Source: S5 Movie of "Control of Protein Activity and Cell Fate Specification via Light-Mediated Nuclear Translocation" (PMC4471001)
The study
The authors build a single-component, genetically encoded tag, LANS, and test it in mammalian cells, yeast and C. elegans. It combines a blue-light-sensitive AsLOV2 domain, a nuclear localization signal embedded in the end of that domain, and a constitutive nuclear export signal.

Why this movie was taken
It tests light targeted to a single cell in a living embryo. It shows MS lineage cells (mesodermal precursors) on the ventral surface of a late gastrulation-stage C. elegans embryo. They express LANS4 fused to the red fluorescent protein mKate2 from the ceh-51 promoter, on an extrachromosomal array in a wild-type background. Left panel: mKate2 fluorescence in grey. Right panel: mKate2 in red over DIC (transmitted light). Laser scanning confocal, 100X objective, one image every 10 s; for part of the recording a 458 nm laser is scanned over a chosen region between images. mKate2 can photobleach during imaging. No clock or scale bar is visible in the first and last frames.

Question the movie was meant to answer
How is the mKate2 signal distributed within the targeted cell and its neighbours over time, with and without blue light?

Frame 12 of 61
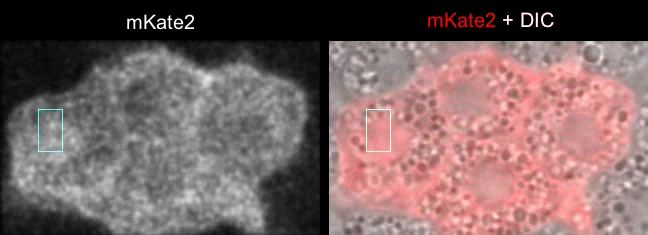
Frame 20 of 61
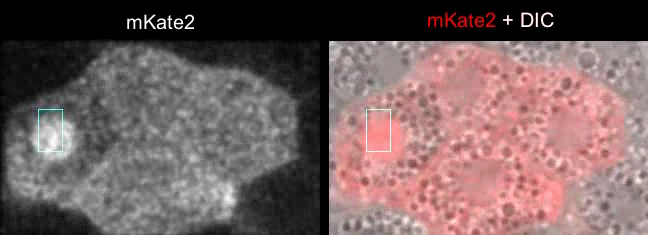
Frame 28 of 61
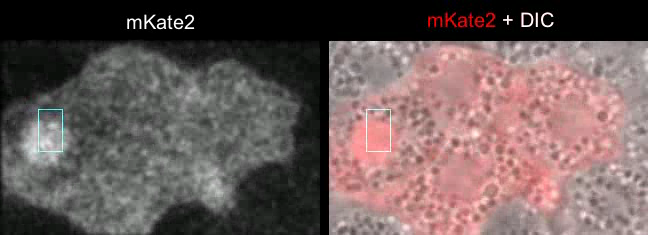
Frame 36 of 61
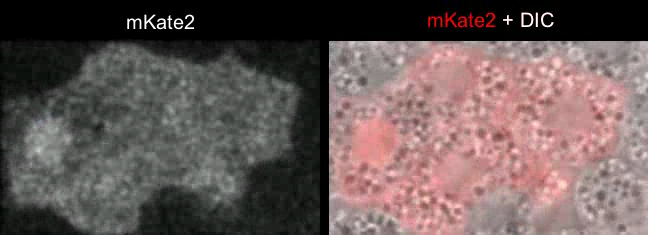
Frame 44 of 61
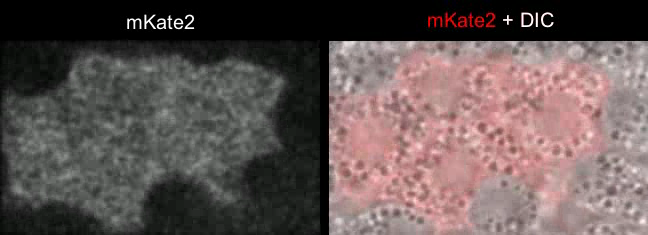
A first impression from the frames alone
Untargeted nuclei lose LANS4 exclusion more than a fixed background seems able to explain. Seen: the three untargeted nuclei are clear dim discs in frames 1-8. They fade into their cytoplasm from about frame 9 to 30 and stay mostly blended, although DIC still shows smooth nuclei. The area outside the labelled cells stays much darker than any nucleus, which limits how large a uniform detector offset or general background could be. Reasoning: out-of-focus tag should bleach along with in-focus tag, so it would not easily raise the nuclear ratio unless focus or cell thickness changed. My earlier preference for background over a bleached tag is therefore weaker than I stated. Guess: part of the loss may be a real change in transport, such as low-level activation, weakened export, or free mKate2 fragments equilibrating through pores.

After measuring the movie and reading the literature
Neighbour cells' nuclei also lose tag exclusion
In 3 of 3 cells that were not lit in one worm embryo, a light-responsive tag that starts out kept from the nucleus becomes more even between nucleus and cytoplasm within about 4 minutes and does not return; the paper's own graph shows this for one of those cells although its text says no change was detectable.

What cannot be tested comes first: there is no embryo imaged without the blue scan, no light-dead tag and no z-stack, so the cause stays open. What can be tested is whether the change is there, and it is, in 3 of 3 untargeted cells of one embryo.

LANS4 is kept out of the nucleus in the dark by an export signal. Only one cell here was given blue light, so its neighbours should have kept dim nuclei. Following them in DIC, I found that nuclear over perinuclear signal, after background subtraction, rose from 0.56 to 0.88, 0.72 to 1.00 and 0.68 to 0.95. Two reach near parity; the upper one stays partly excluded and drifts slightly down late, and the right one is still rising at the end. The targeted nucleus, my positive control, rose to about 1.95 and ended at 0.93, not at its start of 0.57. Random cytoplasmic spots stayed at 1.0. Region size, tracking error and gamma do not create the effect.

The first reader was right that a fixed background fails: 74-85 units are needed and 24-30 are present. The harder rival is a component that does not bleach. Cytoplasmic signal does level off, and nuclear against cytoplasmic signal is roughly a straight line, as that rival predicts. Lateral haze of that size would widen cell edges by half or more; measured edges stay sharp. Blur along z is less likely, since 73-100% added cytoplasmic signal would be needed while DIC nuclear size holds steady, but it is not excluded.

Stray blue light fits the timing and the slower rise in the farthest cell, but 0 of 3 neighbours return to baseline in 290 s, against a published half-time of 67 s. Blocking export makes LANS4 even in cultured cells, so weakened export is plausible; nothing here shows that imaging causes it. In S4, 3 of 3 nuclei regain exclusion; in HeLa, 3 of 3 return only partly. Neither is a matched control.

The effect is already printed. Fig 5D plots the lower neighbour: nuclear signal about doubles while cytoplasm gains about a third. The text says no change was detectable, and the sketches show pale nuclei. The related LINuS study reports unaffected neighbours.

I conclude that the observation is real, plotted for one cell and not acknowledged. The modest lesson is that, in this embryo, the 'unchanged neighbour' and the target's return should be read against a drifting baseline of unknown cause.

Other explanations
Probabilities are for main cause; 2 and 3 make up most of the optical 45%.
1. Detector offset or general autofluorescence: about 3%. Needs 74-85 units; 24-30 measured, including unlabelled embryo cells.
2. Bleach-resistant component or slowly bleaching haze: about 20%. For: plateau and linear N-C relation. Against: edges do not widen as simulated lateral haze requires. An in-focus persistent component with N/C near 1 is not excluded by this.
3. Axial shift or cytoplasm entering the optical section: about 20%. For: cells move and change shape, and z blur need not widen edges. Against: DIC radius steady; overlap needed is 73-100%. No z-stack, so open.
4. Stray 458 nm light: about 12% (within the redistribution 45%). For: rise coincides with ON; the farthest cell (204 px from the box v 99 and 119) rises slowest, but that is 3 cells. Against: 0 of 3 neighbours return to baseline in 290 s though the published recovery half-time is 67 s; the model with that recovery fits far worse (AIC -264 v -356).
5. Imaging dose weakening export: about 20% (within the 45%); no direct test.
6. Free mKate2 fragments or new export-poor protein: about 8%; no evidence.
7. Uniform bleaching alone: about 2%; it leaves a ratio unchanged when exchange is fast (inference).

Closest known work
Nearest is the source itself, PMC4471001 (opened): Fig 5D plots the same rise in one neighbour. What remains new is small: the other two neighbours behave alike, and a fixed background and lateral haze are quantitatively poor explanations.
PMC4104460 (LINuS; passages read): same design, 458 nm ROI on single cells, unlit neighbour plotted; reports neighbours unaffected. Differs: cultured cells, pulses every 30 s.
PMC4748110 (LEXY; passages read): LOV2 export tool with local pulses and bleach correction; no neighbour effect in the passages read.
PMC11567556 (passages read): confocal light dose alters cell function and gene expression in organoids; nothing on nuclear transport of a reporter in the passages read.

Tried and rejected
Constant offset: needs 74-85 units, 24-30 present. Display gamma, region size, jitter: change persists. Lateral haze: simulated edge widening not seen. Pseudo-nuclei: flat at 1.01-1.02. Stray blue with 67 s recovery: poor fit. Inconclusive: N-versus-C line, which a persistent component fits roughly as well; onset at frame 9 v frame 1. My earlier by-eye statement that S1 nuclei simply become dim again is narrowed: measured return is partial in 3 of 3. DIC radius for the targeted cell failed in frames 9-32 (box and tracking) and was not used. Searches found no direct precedent for imaging-damaged nuclear export.

